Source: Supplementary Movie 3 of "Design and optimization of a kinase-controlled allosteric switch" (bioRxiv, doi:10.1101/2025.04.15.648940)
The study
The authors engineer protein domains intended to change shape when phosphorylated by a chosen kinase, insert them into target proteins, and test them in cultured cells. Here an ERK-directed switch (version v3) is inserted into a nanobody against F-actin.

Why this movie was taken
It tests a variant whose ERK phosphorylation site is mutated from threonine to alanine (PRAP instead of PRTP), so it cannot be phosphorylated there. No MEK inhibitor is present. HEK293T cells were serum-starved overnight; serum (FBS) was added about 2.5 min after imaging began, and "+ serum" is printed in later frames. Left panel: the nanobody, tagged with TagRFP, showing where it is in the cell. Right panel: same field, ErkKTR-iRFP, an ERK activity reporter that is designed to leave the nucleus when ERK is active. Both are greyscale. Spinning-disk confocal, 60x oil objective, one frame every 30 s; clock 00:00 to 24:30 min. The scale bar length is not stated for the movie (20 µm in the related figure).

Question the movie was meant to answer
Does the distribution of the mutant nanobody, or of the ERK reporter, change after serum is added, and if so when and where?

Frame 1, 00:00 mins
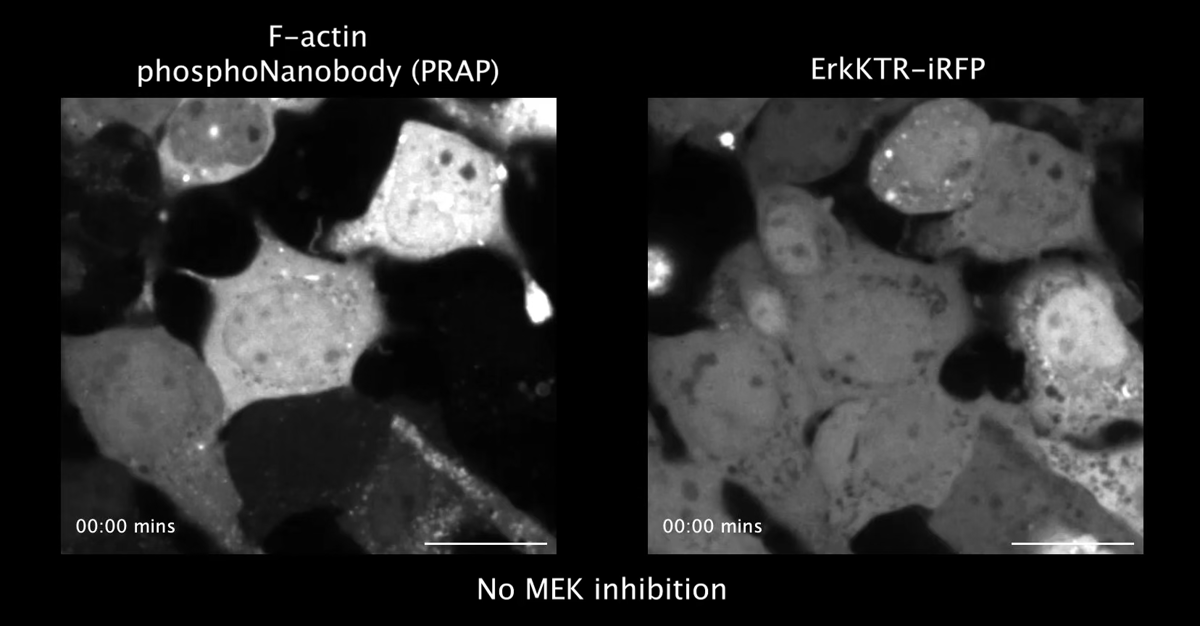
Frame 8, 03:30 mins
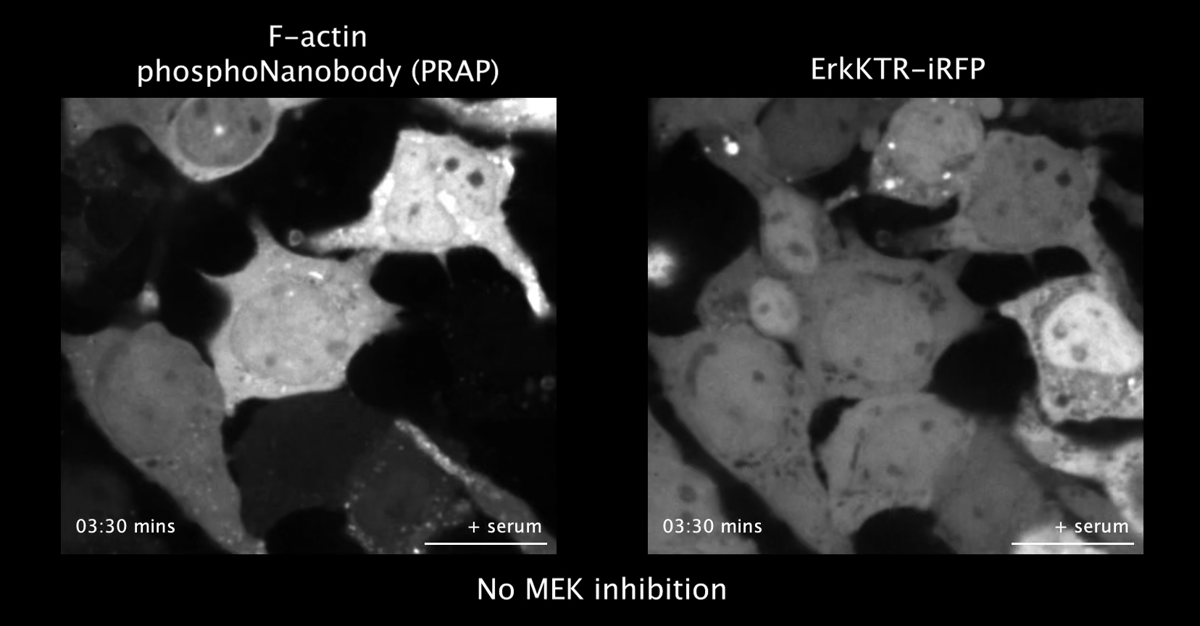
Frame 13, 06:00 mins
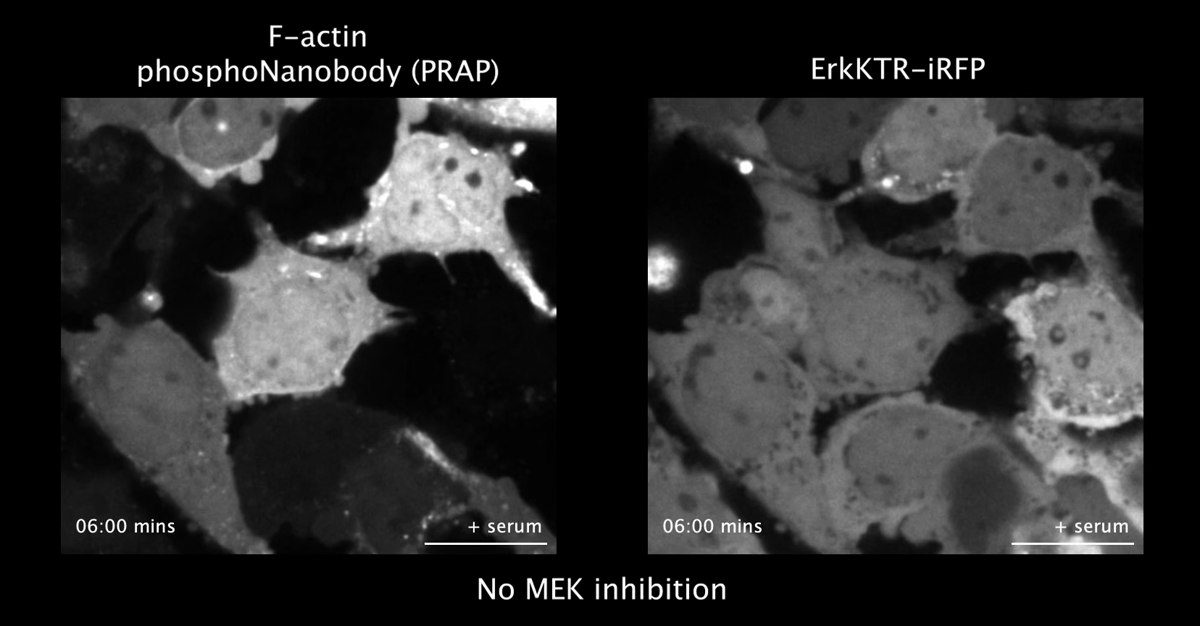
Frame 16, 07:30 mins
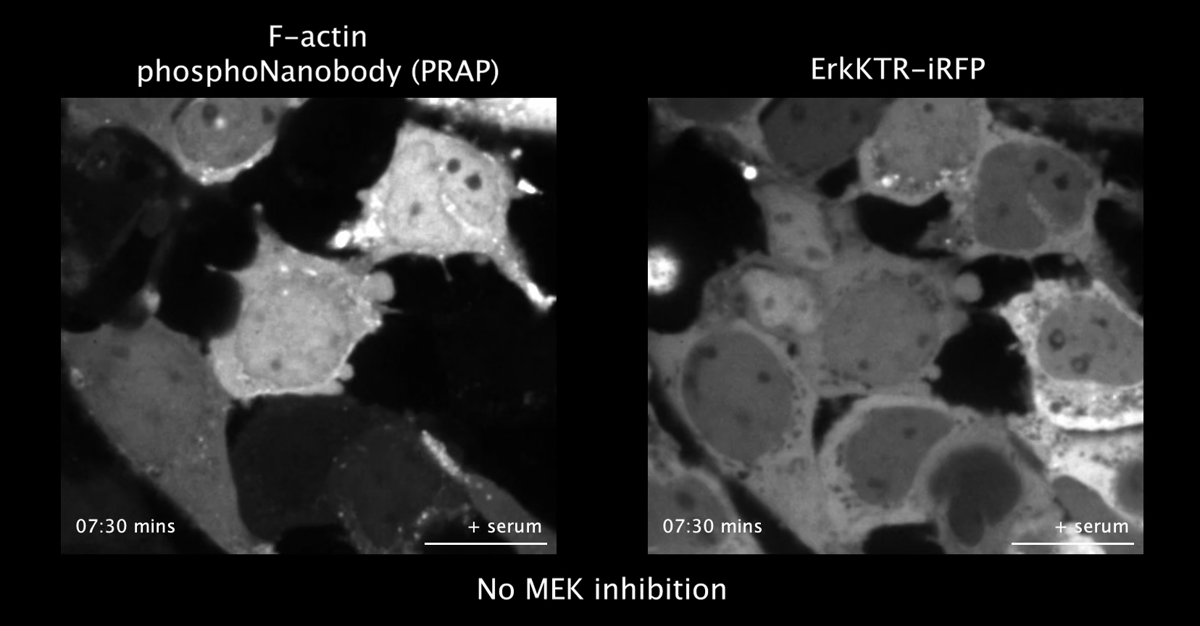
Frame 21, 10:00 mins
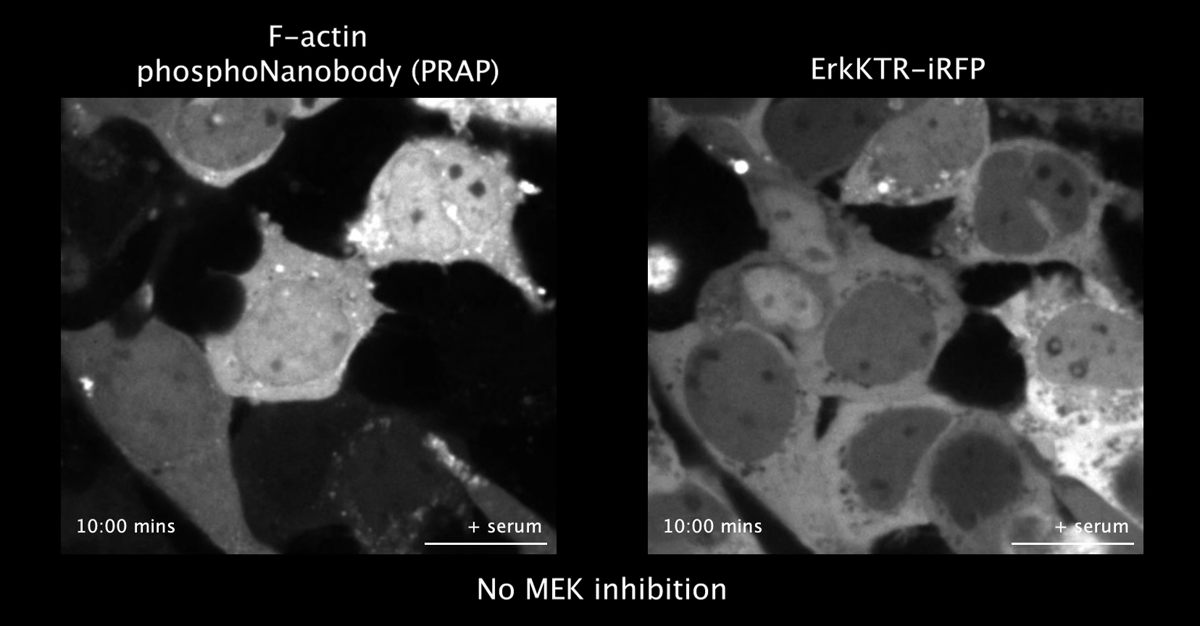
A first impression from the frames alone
One cell shows a sharpening peripheral band of mutant nanobody and a nanobody-poor nucleus. Seen: this cell differs from the central and upper cells. Its nucleus is dimmer than the surrounding cytoplasm from the start. The cytoplasm is a thin rim early and a brighter, better-defined crescent from about 13:30 to the end. It is the one visible exception to the 'no relocation' result. Inference: rounding of the cell around a large nucleus could compress cytoplasm into a crescent, but phosphosite-independent nuclear depletion or cortical recruitment is not excluded.

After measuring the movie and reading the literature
Nucleus-poor mutant nanobody cell was so before serum
One cell of four measured holds less of the mutant actin-binding nanobody in its nucleus than in its cytoplasm, but it was already like this before serum and changed little afterwards; a small build-up at its edge was not cleanly excluded.

Two tests that would settle this cannot be run: there is no neutral volume marker, and this is one cell, cut by the frame edge. My tests for a cortical peak also have patchy positive controls. What follows is claimed for this cell only.

The first reader noticed a cell whose nucleus is poorer in mutant nanobody than its cytoplasm, with a rim that seems to sharpen from 13:30. The first half holds. Its cytoplasm-to-nucleus ratio at frame 2 is 1.44, against 0.85-0.97 in the three other cells measured, and the dark nucleus is plain in enlarged frames.

The change over time mostly does not hold. Along the visible arc, rim over adjacent nucleus is 1.52 before serum and 1.57 from 13:30 on, with no trend after frame 13. The rim was as thick before serum as at the end. It thinned for a few frames after serum went in, when the whole field moves, then the cell blebbed and recovered. So "thin early, crescent late" compares a brief contraction with the resting state. Three measures disagree: rim over central nucleus rises about 10%, one line at the lower pole rises more, and an edge-distance index climbs from 1.02 to 1.31, as much as in some phosphorylatable cells.

Is that cortical binding? I think not, but cannot exclude a small amount. The index compares cytoplasm with nucleus wherever the rim is thin. In thick rim the profile is flat, as in 7 of 8 line scans, and there is no separate bright edge like that in Movie S1. Yet the thick-rim test also missed that edge in Movie S1 at its peak, and the line scan found it in one cell but not another.

Nuclear export after serum is not needed: the nucleus dims by a tenth, less than neighbours. Geometry alone is unlikely: before serum the ERK reporter is about even or lower in the rim (0.87-1.02), though it shuttles and is not a clean volume marker. The reporter left this nucleus and partly returned, so the cell responded to serum.

Nucleus-poor cells are not unusual in this experiment: 5 of 15 sampled cells across four movies, 4 of them in Movie S1, but only 1 of 6 mutant cells. The paper's figures show nucleus-poor and nucleus-rich cells without comment, and its 31 mutant cells show little cytosolic clearance. Why cells differ is untested; pore limits and export signals in related nanobodies are leads. This cell does not overturn the paper's conclusion. The NLS-tagBFP marker already in these cells, plus a volume marker, would help.

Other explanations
1. Small phosphosite-independent cortical recruitment: 12%. For: target edge index 1.02 to 1.31, as large as in PRTP cells of S1 over the same windows (A 1.19, 1.02, 1.28; B 1.09, 1.25, 1.16; D 1.06, 1.06, 1.23; C no rise); lower-pole rise; a neighbouring PRAP cell has a transient line outer/inner of 1.26 at frame 16 and index 1.07. Against: where the rim is thin that index compares cytoplasm with nucleus; in thick rim no outer peak; no separate bright edge line like the PRTP cells in S1 by eye. Control weakness: S1 A is detected (index about 1.7 near frame 12, line 1.32 at frame 16), but the thick-rim test gave 0.89 and 0.87 in S1 B and A at 6:30-9, and the S1 B line was 1.70-1.88 before serum and 0.65 at frame 16.
2. Progressive nuclear loss after serum: 5%. Against: nuclear nanobody falls 10%, less than in neighbours.
3. Geometry/optical thickness alone: 5%. Against: before serum the nanobody rim is 1.5 times nucleus while KTR there is 0.87-1.02. KTR shuttles actively, so not decisive.
4. Neighbour overlap or bleed-through: 3%. Against: crescent faces dark background and has no KTR counterpart before serum.

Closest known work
Nearest: PMC7426870 (opened, passages), the parent OptoNanobody paper. Same TagRFP actin nanobody family; some LOV-inserted anti-mCherry nanobodies left the nucleus in light, attributed for two variants to an export signal at the junction. Differs: light-triggered and a property of the construct, whereas here it is static and varies between cells. What is left as new: only that one PRAP v3 cell is nucleus-poor before serum.
PMC9437005 (opened, passages): no sharp pore cutoff, 40-60 kDa commonly cited; near my domain-size estimate for this fusion.
PMC2843706 (opened, passages): soluble tagged LC3 shows a nuclear/cytoplasmic bias that EGFP lacks; opposite direction, another protein.
PMC6675784 (opened, passages): actin chromobody with NLS, nuclear by design; not equivalent.
PMC3443220 (opened, passages): substance-P, ROCK-dependent blebbing in HEK293-NK1R cells; another stimulus.
No search found cell-to-cell variation of this nanobody reported; ten searches were the limit.

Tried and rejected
First cortical-peak index: boundaries slipped in S1, and some cytoplasm regions fell outside cells; those were re-placed in a check. Edge-distance index: rises in the target, but its inner band falls on nucleus there; reported as evidence against me. Thick-rim test: misses the visible PRTP cortical signal in S1 at its peak, so its null is weak. Line scans: single manual lines; control works in S1 A at frame 16, not in S1 B. Whole-cell integration impossible because the frame top truncates the cell. Not runnable: neutral volume marker, z-stack, more PRAP fields. Checked without finding a fault: registration, saturation and repeated frames.

